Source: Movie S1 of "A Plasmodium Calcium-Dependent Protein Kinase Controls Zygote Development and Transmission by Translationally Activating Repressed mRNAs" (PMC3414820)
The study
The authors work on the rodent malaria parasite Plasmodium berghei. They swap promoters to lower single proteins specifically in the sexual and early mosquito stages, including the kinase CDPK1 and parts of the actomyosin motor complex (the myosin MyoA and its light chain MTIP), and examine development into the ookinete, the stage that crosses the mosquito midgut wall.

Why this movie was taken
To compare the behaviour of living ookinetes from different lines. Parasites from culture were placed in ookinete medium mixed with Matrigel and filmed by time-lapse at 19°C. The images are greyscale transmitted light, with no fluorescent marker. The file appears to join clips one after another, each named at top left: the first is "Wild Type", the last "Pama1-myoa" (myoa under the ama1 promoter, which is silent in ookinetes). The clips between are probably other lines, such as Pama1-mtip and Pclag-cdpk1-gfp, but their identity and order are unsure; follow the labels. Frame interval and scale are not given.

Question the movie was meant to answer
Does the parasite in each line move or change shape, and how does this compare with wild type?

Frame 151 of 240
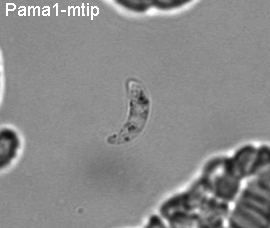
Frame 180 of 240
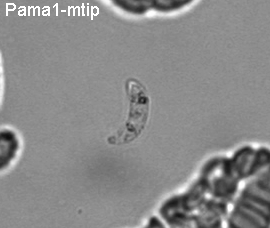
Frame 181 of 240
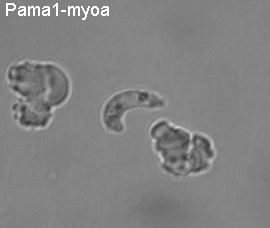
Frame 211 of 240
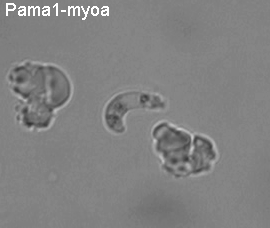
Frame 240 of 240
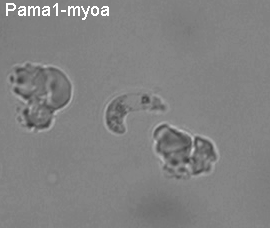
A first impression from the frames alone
Flicking in the MyoA line is roughly rhythmic and grows stronger. Seen and logged in the notes: outward flicks near 189, 200, 207, 216, 223 and 232, about 7 to 11 frames apart, with the concave edge moving about a tenth of the cell width early and up to a fifth later. Neighbouring clumps only drift slowly. Inference: quick opening and return to a preferred curve resembles load and release, in which residual MyoA, another myosin or a cortical force builds tension until grip on the gel gives way. Growth in amplitude could mean the motor is recovering, adhesion is loosening, or the cell is slowly rolling so that the same flick projects larger. A chance sequence is possible with six events.

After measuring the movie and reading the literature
Gliding-dead malaria ookinete still makes repeated brief straightenings
One malaria ookinete from a line lacking detectable myosin A stays in place but briefly straightens its curved body six times in a 60-frame clip; the strokes look fairly evenly spaced and larger later on, but six strokes in one cell cannot show a true rhythm or a real increase.

An ookinete normally glides with a myosin A motor. In the last clip that motor is silenced and the parasite stays in place, curved like a banana. The first reader saw its blunter end flick outward repeatedly, roughly in rhythm and with growing strength.

The limits come first. This is one cell and six strokes, with no killed-cell control, no other movie and no frame interval. The rhythm, the growth and the cause cannot be settled here.

The flicks themselves are real. All six logged events appear at frames 189, 200, 207, 216, 223 and 232, with edge excursions of 1.5 to 3.2 pixels, 9 to 20% of cell width. The same six are found whether the image is aligned on the cell or on either clump; one alignment adds a weak seventh at 195. No frames are repeated and drift is slow. The motion is more than a tip flick: the outer flank moves in, the bay opens and the tip lengthens. The far end shifts slightly the other way at six of six events (circular-shift p = 0.017), while the clumps hold still relative to each other. I read each stroke as a brief straightening of the whole arc. That it is active is inferred.

The even spacing is suggestive. Random timing gives P 0.004 to 0.03 for six events, but looser or stricter thresholds give 0.14 and 0.32, and the spectrum gives 0.12 or 0.04 by signal. The growth is not monotonic, with one-sided P 0.07. Chance or slow rolling could produce it.

Load and release gains no clear support. Pre-stroke slopes are mixed, opening and closing times do not differ significantly, and interval does not predict stroke size unless the weak event at 195 is counted, which gives p = 0.08. These tests are weak at this sample size. Trace MyoA, another myosin or cortical elasticity all remain possible.

In the same file, the one MTIP-depleted cell bends at both ends without a significant period, and the one CDPK1-depleted retort is almost still.

The source paper already says both motor mutants "were able to bend and twitch, although neither could glide", citing this movie; its Figure 3C plots displacement only and Figure S2 shows genotyping. Residual bending or stretching is also known in ctrp and OMD ookinetes. The closest earlier study, Siden-Kiamos 2011, could not be read.

Verdict: real twitching that the paper already reports. Rhythm and growth are weak leads from one cell.

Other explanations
1. Load and release on the gel (first reader's idea), about 0.15 as mechanism; untested. For: return to a preferred shape. Against: pre-event slopes have mixed sign (4 of 6 positive, 2 of 6 negative); opening takes 1-3 and closing 2-4 frames, not significantly different (p = 0.16); 212-216 opens gradually; interval does not predict amplitude with the six events (rho 0.26, p 0.67, n = 5). In its favour, adding the weak event at 195 raises rho to 0.77, p = 0.08.
2. Roll or tilt making the same stroke project larger, about 0.3 as the reason for apparent growth; not separable in 2D. The halo and granules change through the clip. Less likely as the cause of the strokes, since both ends move oppositely.
3. Chance for the growth and even spacing, about 0.5: growth one-sided P 0.07, rhythm depends on threshold.
4. Stage jitter, splice or focus artefact, under 0.03: same six events under three registrations, no repeated frames.
5. Passive motion in loose gel, about 0.1: one-sided pulses over several frames argue against it, but no dead cell was filmed.

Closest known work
Nearest opened: PMC3414820 (source, passages): same line and movie, "bend and twitch". Left as new: only the stroke timing, size and two-ended straightening in one cell.
PMC2742896 (opened, passages): ctrp ookinetes lose forward motility "although occasional bending was still observed (not shown)". Same residual bending; adhesin mutant, untimed. Its 1 frame per 5 s used another microscope, so no calibration here.
PMC6760768 (opened, passages): omd(-) ookinetes do not glide but stretch, likened to ctrp and cdpk3 mutants; untimed.
PMC4286792 (opened, one passage): stationary rotation of ookinetes; different motion.
PMC3402405 (opened, passages): shape changes in gliding IMC1h-KO ookinetes; different process.
PMC8557484 (opened, passages): TRAP-family mutant sporozoites still wave and patch-glide; other stage and genes.
PMC3954763 (opened, passages): Toxoplasma myoA KO, about 15% residual mostly circular gliding; other species.
PMC5663884 (opened, passages): cites Siden-Kiamos 2011 on MyoA depletion in ookinetes. That paper, the closest prior study, was not found in PMC and NOT read; it may describe this bending.
PMC3942320 (opened): no match to my terms.

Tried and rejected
Ray-traced tip angle and rows 132 and 136 jumped onto granules and were not used for statistics. Single-line control edges are noisy: one clump line gave 3-4 false events, the convex flank 3-5 events, some expected because it moves with the bend. Single-edge tracing of the mtip cell was too noisy for a firm negative on rhythm. Rise-fall asymmetry: p = 0.16. Anterior tip trace: no period, p = 0.94. The wild-type clip turns and moves, so it was not used as a rhythm control. Nine literature searches and passage reads of eight other papers found no report of rhythm.

